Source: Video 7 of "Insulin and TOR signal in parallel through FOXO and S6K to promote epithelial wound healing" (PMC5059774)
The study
The authors use a laser to destroy one or a few cells in the epidermis of living, anaesthetised third-instar Drosophila larvae, film the healing, and test what insulin and TOR signalling do in it.

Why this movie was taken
It is part of the description of single-cell wounds. The Brainbow system (Cre; 69B-Gal4, UAS-Brainbow-M) marks epidermal cells with different fluorescent proteins, so material from one cell can be told apart from its neighbours. GFP is shown in green and RFP in magenta; where both signals overlap the image looks pale or white. A single green cell was ablated; this is presumably the green cell near the centre at the start, though no label marks it. One panel. Each frame is a confocal projection of 57 planes spaced 0.28 µm apart, so overlapping colours may lie at different depths. The printed clock runs from -7 to 133 min; negative times are presumably before wounding. Scale bar 28 µm. The paper does not say what the dark areas are.

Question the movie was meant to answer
What becomes of the material of the ablated cell, and what do the surrounding epidermal cells do over time?

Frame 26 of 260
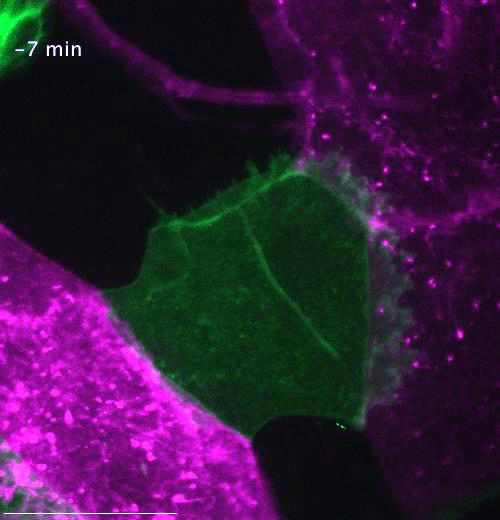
The larval epidermis is a single sheet of large, flat cells, known from other work to be polyploid and no longer dividing. Lateral junctions seal the cells together, with cuticle above and a basement membrane below. Because the sheet cannot replace a lost cell by division, its neighbours have to close the gap by moving, spreading or changing shape. Ablating one cell tests how they do this, while Brainbow shows where the dead cell's material goes.

The tissue is still intact at -7 min. The GFP cell, presumably the target, is about 40 µm across, with continuous borders and label through its whole area. It meets RFP cells on two sides. Its membrane extends past the borders in a ragged, finger-like fringe that overlaps the RFP neighbour, so the cells interdigitate or overlap even before injury; the fringe is probably basal, but the projection cannot show depth. The thin line across the cell may be a membrane fold or a sheath around a sensory dendrite.

RFP cells carry bright puncta, probably vesicles, so later puncta alone will not prove uptake; GFP inside them would be more telling. The dark areas are probably cells without detectable label, since nothing here suggests a wound.

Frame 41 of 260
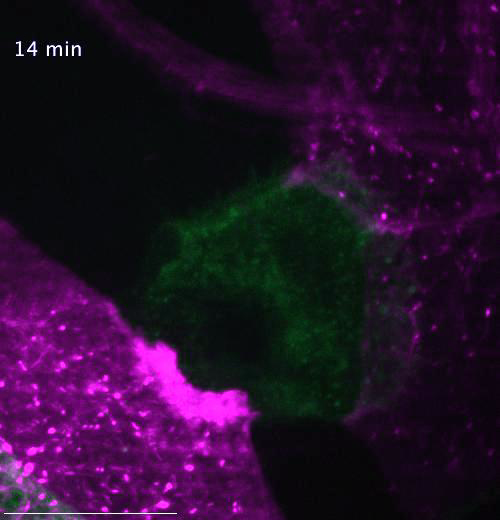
The GFP cell is confirmed as the target, and one neighbour is already responding. At 0 min the target is still continuous; by 7 min it has lost its sharp borders and internal line, and its label is dim and granular, with a dark region next to the heavily labelled RFP cell. This fits ruptured membrane and leaking or fragmenting contents, although the GFP left behind shows that debris still occupies the gap.

That RFP neighbour gathers label along its wound-facing edge, slightly at 7 min and strongly by 14 min, and a lobed front has advanced about 4 µm over the dark region. It is probably building a ruffling, actin-driven protrusion from piled-up membrane. Blebbing or folding of a damaged edge is also possible, since actin is not labelled. The RFP neighbour opposite shows no comparable build-up, only fading of the overlapping GFP fringe. The wound outline has barely moved inward, and uptake of GFP is not yet evident.

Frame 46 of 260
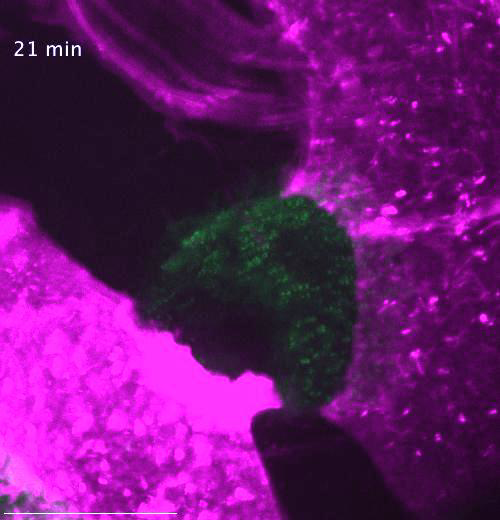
The gap is now closing, and more than one neighbour is contributing. Around the wound's lower end, the strongly responding RFP cell has pushed its lobed front roughly 2–5 µm further, while the opposite RFP cell's border has moved inward by about 2 µm, and more at its corners. Between them, the unlabelled neighbour's wound-facing edge has shortened by about a third. This looks like two mechanisms together: protrusive spreading at the ragged front, and contraction along the smooth, rounded opposite margin. In this epidermis actomyosin is known to build a cable at wound margins, but here that is only inferred.

The dead cell's remains have broken into discrete GFP granules, probably membrane fragments or vesicles. They stay within the gap, and I see no clear GFP puncta inside the neighbours, so uptake is still unproven.

RFP brightens in every cell and in the background, so gain or display scaling probably contributes; the swollen-looking puncta in the responding cell cannot be read as new protein or vesicles.

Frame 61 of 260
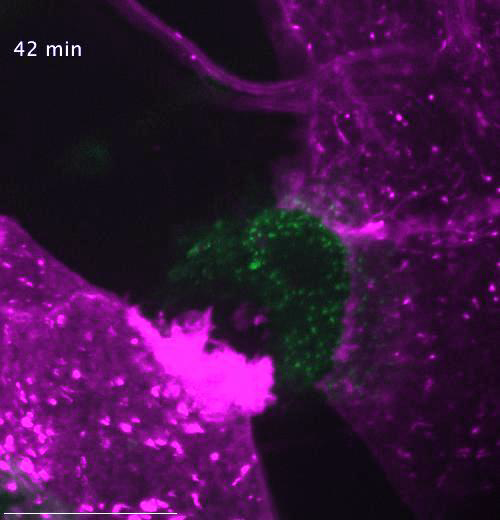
The responding RFP neighbour is now crawling into the gap. Its blunt lobes have given way to a ragged front, with a rounded lobe at 35 min and, by 42 min, pointed spikes with a thin veil between them, reaching about 5–10 µm farther in at one spot and much less elsewhere. This favours actin-driven protrusion over simple blebbing, though actin remains unlabelled. RFP stays saturated at the front while the cell body dims, consistent with membrane piled into the protrusion, although display scaling probably contributes to the dimming.

The opposite RFP neighbour moves in more slowly, mostly at its corners, and gains a beaded RFP rim from about 35 min, so its margin is no longer passive.

The remaining GFP is packed into a smaller gap as sharper granules. Fine GFP specks also overlap the opposite neighbour, but they lie where the target's fringe was, so fragmented fringe is as likely as uptake. Faint RFP bodies in the gap since 28 min could be shed fragments or protrusions at another depth.

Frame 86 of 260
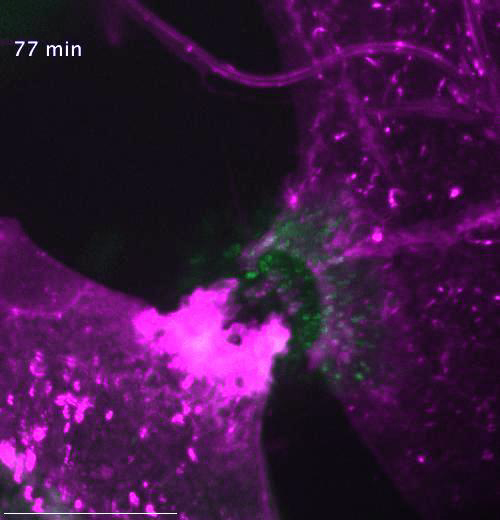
The neighbours are pinching the wound, and the opposite RFP cells are now clearly active. Since 42 min their rounded margin has moved inward about 5 µm, mostly after 56 min, while a strip of RFP has reached along the gap toward the responding cell. That cell's upper lobe has advanced a similar distance. The two fronts are only about 4–5 µm apart at the narrowest point, beside the lower unlabelled neighbour, which is losing its wound edge; above this a pocket more than 10 µm wide is still open.

At the ragged front, looping folds appeared and filled in by 77 min, probably as membrane ruffles collapsed together. The small dark holes left behind could be macropinosomes or trapped pockets.

GFP granules now overlap RFP over ground that was open gap, so these neighbours have probably spread over or under the debris. GFP also lies up to about 10 µm behind their margin, but still within the area of the target and its old fringe. The margin came to the debris, so this overlap alone is not evidence of uptake. The responding cell is different: a diffuse GFP-channel signal rises across its body, while the opposite cells at equal RFP stay flat. Shared gain or ordinary RFP bleed-through cannot explain that, though its source is unknown.

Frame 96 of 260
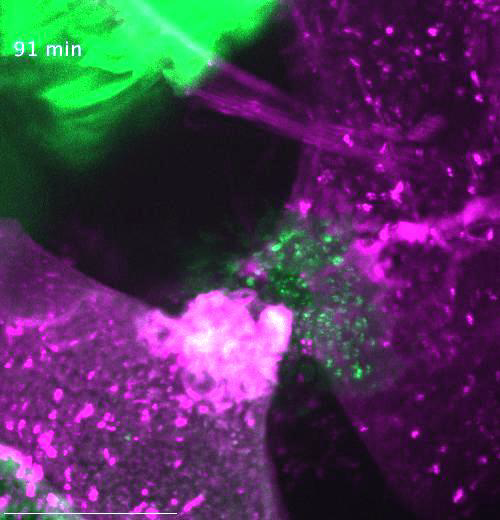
The neighbours have nearly closed the wound, and the opposite RFP cells did most of this last stretch. Their smooth, curved margin still outlined a dark gap at 84 min. By 91 min RFP fills its lower part, leaving a dim pocket about 6 µm wide, full of GFP granules, beside the responding cell. That cell's leading lobe hardly advanced. Instead, its notch filled and its front bunched into a rounded mass of loops and rings, probably folded membrane with some large vesicles.

Separate GFP puncta now lie more than 10 µm behind the opposite cells' advancing edge, but none lies beyond where the target and its fringe had been. The cells have therefore advanced over or under debris that largely stayed put. In punctured larvae, spreading epidermal cells engulf some debris but leave most of it outside (PMC479041), so both fates are possible here. The pale responding cell is not simple bleed-through: its GFP-channel signal climbs across the whole cell while the opposite cells at equal RFP stay flat. It may have taken up GFP, exchanged it with the live GFP cell beside it, or changed its own fluorescence. RFP also brightens along the border between the opposite cells, perhaps where membrane crumples as they converge.

The large GFP sheet arriving beside the shifting fibres while the epidermis stays put is probably deeper tissue moving into the imaged volume, not new expression.

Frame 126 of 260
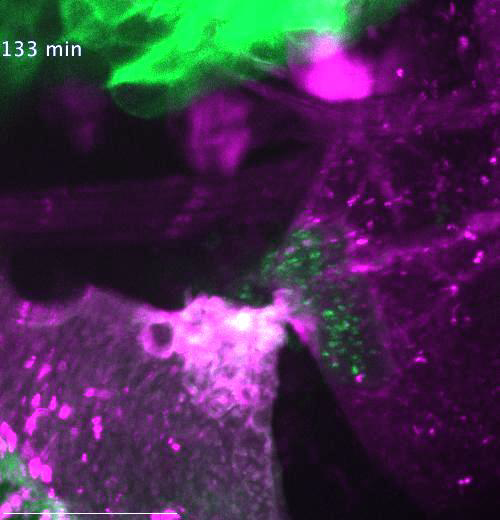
The epidermis has moved from closing the gap to consolidating contact. The responding RFP cell's blunt leading lobe has flattened into a narrow tongue that meets the opposite RFP cells from about 119 min. It now bridges the former dim seam and separates the two unlabelled regions. Contact looks established, but resealed junctions cannot be confirmed without a junction marker.

Behind the tongue, the responding cell's bunched mass is loosening into rings, with one clear ring about 5 µm wide. This suggests the cell is internalising surplus membrane as macropinosome-like vacuoles, though folds seen end-on would look similar.

The dead cell's GFP debris contracts rather than simply fading. Its footprint over the opposite cells shrinks by about 30% between 91 and 126 min, while the brightest puncta keep their intensity; they dim only at 133 min, when the unwounded GFP cell dims too. The puncta settle into two clusters on either side of the border between the opposite cells. Uptake by each cell would produce this, but so would debris squeezed together as the tissue closes, and slow clearance at the patch edge is possible.

The GFP sheet and rounded RFP bodies come and go within minutes, supporting moving deeper tissue; the faintly banded strip is probably muscle.

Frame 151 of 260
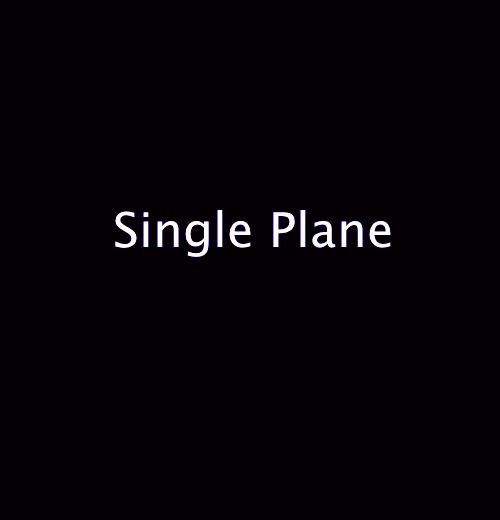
The epidermis is not shown here, so healing cannot be followed past 133 min: the projection has ended and a title announces single-plane images. The last evidence remains a bridged gap, with the dead cell's GFP puncta lying over the opposite RFP neighbours and a bunched, ring-filled mass in the responding cell.

If the same wound is shown next, one optical section can test what the projection left open. GFP puncta surrounded by RFP cytoplasm in the same plane would favour uptake into phagosomes, whereas puncta absent from the neighbours' plane would fit debris trapped above or below them. A closed ring would be easier to read as a vacuole, although a fold cut across could still mimic one. The GFP sheet should drop out of the epidermal plane if it is deeper tissue. A single plane can also lose puncta simply because they move out of focus, so disappearance alone would not show digestion.

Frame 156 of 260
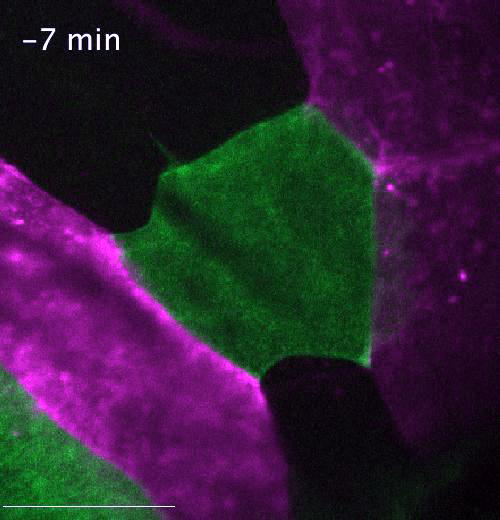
The epidermis is shown intact again because the movie has gone back to -7 min, so this is the pre-wound baseline in one optical section. The target still fills its place as a continuous GFP cell, sealed against its neighbours along sharp borders.

Its fringe is reduced here to a faint haze over the opposite RFP neighbour, which supports overlapping processes lying mostly at another depth, although this plane cannot say whether they are basal. A broad dim band crosses the target, and a similar one runs through the RFP cell that later responds. Gentle folding of the sheet probably carries membrane out of the plane there, rather than label being lost.

That RFP cell already has a bright rim on both its long sides, so its later wound-edge build-up adds to existing border membrane. Neither RFP neighbour shows distinct GFP puncta in this plane, which makes any that appear later more informative about uptake.

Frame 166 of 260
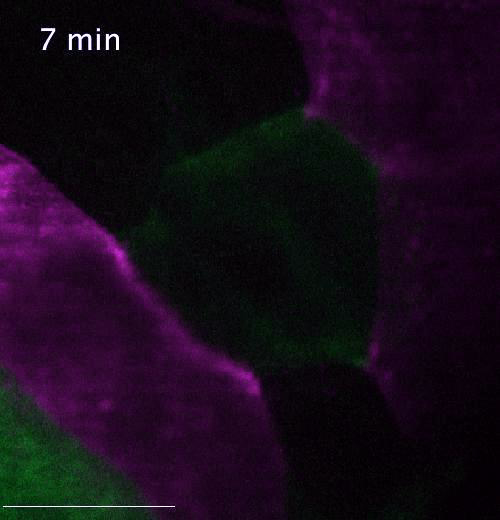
The ablated cell has lost most of its labelled membrane from this plane, while its neighbours still hold the outline of the gap. It was intact at 0 min, but by 7 min only a faint GFP haze remains, strongest along the unlabelled neighbours. The untouched GFP cell beyond the responding RFP cell keeps much of its signal, so rupture, rather than bleaching alone, explains the loss. The haze may be membrane still held at the old junctions, and the granular debris in the projection probably lies mostly at another depth. The fringe over the opposite neighbour has also faded, as expected if it belonged to the target.

The responding cell keeps a bright wound-facing rim, strongest toward its two ends, while its interior dims. This could be early membrane accumulation, but RFP fades and blurs in the opposite neighbours too, so a focus shift probably contributes. Its edge has not clearly advanced here, and the wound has not visibly widened, so any recoil was small or already reversed.

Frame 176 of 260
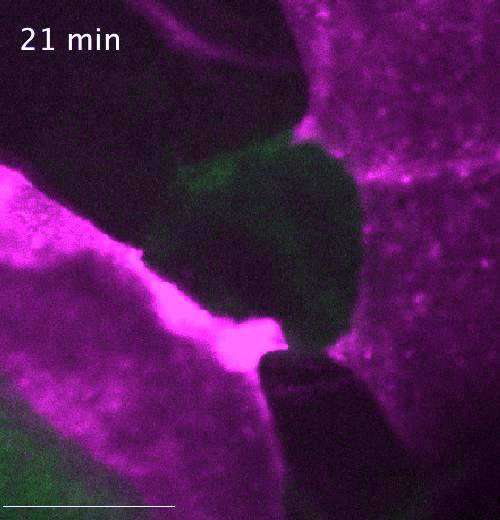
The neighbours now close in from both sides, and a single optical section shows that the responding RFP cell's protrusion really belongs to its wound edge rather than being stacked layers. By 14 min its smooth rim has pushed out two bright lobes, one midway and one at the corner with the lower unlabelled neighbour. By 21 min they have merged into a thick band that advances about 5 µm and wraps along that neighbour's margin. Because the lobes appear before RFP brightens everywhere, local membrane accumulation is real; the later saturation is partly gain or display.

The opposite RFP cells barely move until 14 min, then draw in by only 1–1.5 µm along their middle, and more at their corners. Their angular border becomes a smooth arc, as a tensioned actomyosin cable would produce, while the lower unlabelled cell's wound edge shortens.

GFP remains a haze, strongest by the upper unlabelled neighbour. The newly visible puncta in the opposite cells are RFP, so they show no uptake.

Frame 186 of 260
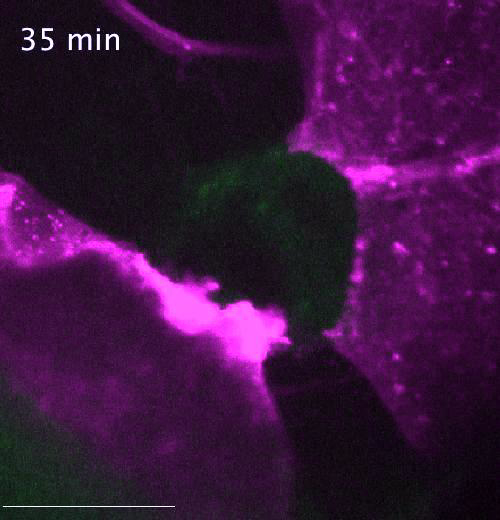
The responding RFP cell is changing from a broad swelling into a ruffling, protrusive edge. Its corner lobe rounds up and advances about 2 µm by 28 min, then largely stalls. By 35 min the middle lobe has put out small buds, the longest reaching about 3–4 µm. Push and pause at separate spots suggests local actin-driven ruffling, though rounded buds could also be blebs.

The opposite RFP cells keep a smooth arc that creeps in only 1–2 µm, slightly more at the lower corner. This steady, shared movement fits contraction along their margin. RFP beads now line that margin and brighten where their mutual border meets the wound, perhaps as membrane crumples. Cell-body puncta and the thin line in the upper unlabelled neighbour sharpen too, so focus contributes.

The target's GFP haze weakens, but the live GFP cell beyond the responding cell weakens too, here and through the full-depth projection, so this is largely lower detection rather than clearance. The haze's retreat from the upper neighbour's old border may also be partly this effect, although that unlabelled cell may be advancing. No clear GFP puncta lie inside the RFP neighbours in this plane, leaving uptake unsupported so far.

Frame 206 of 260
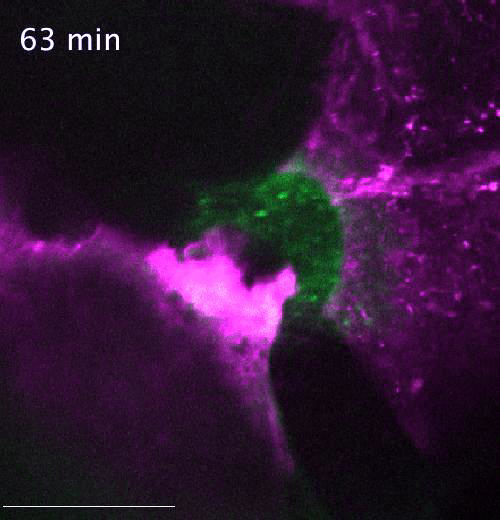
The responding RFP cell crawls in by extending thin membrane first and filling it later. Its buds loop around a dark pocket at 42 min, then by 49 min become spikes with a faint veil about 7 µm ahead of the 35 min front. The dense RFP mass follows, while the corner lobe stretches 5–6 µm as a second prong. This two-step advance in one plane fits actin-driven ruffling better than blebbing; the loops could trap fluid as macropinosomes, although none visibly detaches. The opposite cells' margin keeps its smooth curve and draws in only 2–3 µm.

GFP returns as bright granules from 49 min, but the ablated cell is not making more: in the full-depth projection the live GFP cell also dips at 28–35 min and recovers by 49, so detection recovered. A shifted plane and crowding of debris probably add to it.

GFP now overlaps the opposite cells' RFP several micrometres behind their margin, with a few puncta at the lower corner by 63 min. All of it lies where the target and its fringe had been, so remnants of that fringe, overrun as the margin moves in, explain it at least as well as uptake.

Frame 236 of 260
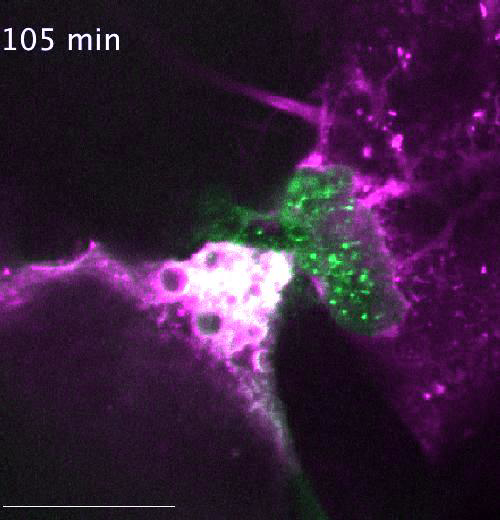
The epidermal neighbours have closed most of the gap, and in this plane the opposite RFP cells cover much of the final distance. Their arc narrows the opening until 84 min; by 91 it has lost its sharp rim and dim RFP spreads inward, but a dark pocket up to about 7 µm wide remains and shrinks to a wedge by 105. The responding cell's tip gains only 2–3 µm while its notch fills by about 5 µm. The lower unlabelled neighbour also moves in about 5 µm. Round vacuoles appear behind the prongs by 91 min and are about 4 µm wide with their rims by 105, so macropinosome-like uptake of fluid and surplus membrane is now more likely than folds seen end-on. They hold no obvious GFP puncta.

The responding cell turns pale even far from the wound, while the opposite cells at equal RFP gain no GFP signal, so this is a change in that cell rather than shared gain or bleed-through. Taken-up GFP, exchange with its live GFP neighbour or altered fluorescence remain possible.

Bright GFP puncta share a plane with the opposite cells' RFP, but they fill a sharply bounded, RFP-rimmed patch that stays within the target's old area and fringe. The cells' margins have crossed debris that did not spread outward, which favours trapping over freely dispersing phagosomes. A GFP-lined seam remains beside the upper unlabelled neighbour.

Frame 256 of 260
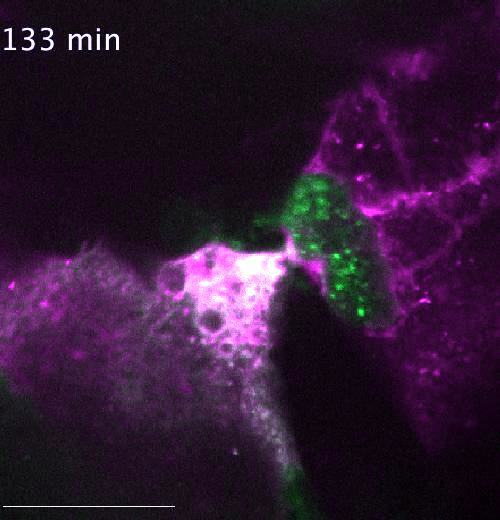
The epidermis is now consolidating its new contact. The responding RFP cell's leading corner, still blunt at 119 min, sends out a tongue about 2 µm wide that joins the opposite cells' RFP rim in this plane by 126 min and stays through 133. So the bridge in the projection was not merely cells overlapping at different depths, though whether junctions have resealed remains unknown. The neighbouring GFP seam fades, so the upper unlabelled cell may be occupying it, and the lower unlabelled cell has moved in a further 2–3 µm.

The responding cell's large vacuoles hold their places for 28 min, one of them at constant width, arguing further against transient folds; if they are macropinosomes, they are processed slowly.

The dead cell's GFP puncta stay inside the same RFP-rimmed patch, in two clusters separated roughly where the opposite cells' border would run. The patch is not static: it shrinks from about 350 to 260 µm² and its outer edge draws in by 1–2 µm, while the bright puncta keep their intensity until the last frame. Contraction without dispersal fits debris confined and compacted between or against closing cells, but each cell could also be gathering its own engulfed share, and clearance is unfinished. The broader RFP haze in the responding cell's body probably reflects plane shift, not spreading.

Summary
The larval epidermis is a sheet of large cells, known from other work not to divide, so neighbours must move or change shape to replace a lost cell. At -7 min the GFP target was intact, with a fringe overlapping the opposite RFP cells. By 7 min its membrane label had collapsed into haze and granules. One RFP neighbour gathered membrane at its wound edge by 14 min, ruffled by 35 min, and extended spikes with a thin veil by 42–49 min, probably driven by actin; its front went furthest, up to about 20 µm. The opposite RFP cells drew in along a smooth arc by about 8–9 µm by 77 min, probably under actomyosin tension, and did much of the last stretch. The lower unlabelled neighbour also moved in by about 10 µm. A pocket 6–7 µm wide remained at 91 min. By 126 min a tongue from the responding cell met the opposite cells' rim within one optical plane. Vacuoles persisted behind its front, and GFP puncta remained in a shrinking, RFP-rimmed patch at 133 min. Neither actin, myosin nor junctions were labelled, and brightness and focus changed.

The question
The movie answers this partly. It shows clearly that neighbours close the gap, one by ruffling and spreading, others by advancing along a smooth margin (frames 41–96 in projection, 166–236 in single plane), with contact at frames 126 and 256. The target's label breaks into granules that persist to 133 min and never spread beyond the area of the target and its fringe; the neighbours' margins move over or under them. Sharing a plane with the opposite cells' RFP permits uptake, but this stationary, bounded patch fits trapped debris better. Separately, a diffuse GFP-channel signal rises through the responding cell, but not in other RFP cells of equal brightness. That is not shared gain or ordinary bleed-through; whether it is the dead cell's GFP is unresolved.

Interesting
First, neighbours of one wound look different: one ruffles while the others keep a smooth arc. In the same study's single-cell wounds, PIP3-rich ruffles (Movie 4) and a myosin cable (Movie 2) surround the whole gap, so dim RFP may hide ruffles in the opposite cells. Imaging actin and myosin over many wounds, with local Rac or Rho inhibition, would test it.

Second, the ruffling cell holds round vacuoles from about 91 to 133 min, about 4 µm wide with their rims. Round spaces about 5 µm wide also appear beside the wound in Movie 6, at about 84–112 min, so they recur. They may be macropinosomes recovering surplus membrane; fluid dextran, Rab5 and Rab7 markers, and PI3K inhibition would help.

Third, the responding cell alone gains a diffuse GFP-channel signal from about 28 min. Uptake of the target's label, exchange with the adjoining live GFP cell, or a change in its own fluorophores could do this. Larval epidermal cells do fuse around puncture wounds, over hours (PMC479041), but the border with the live GFP cell stays sharp here. Photoconverting a tag in the target only, with and without the engulfment receptor Draper, would separate these.

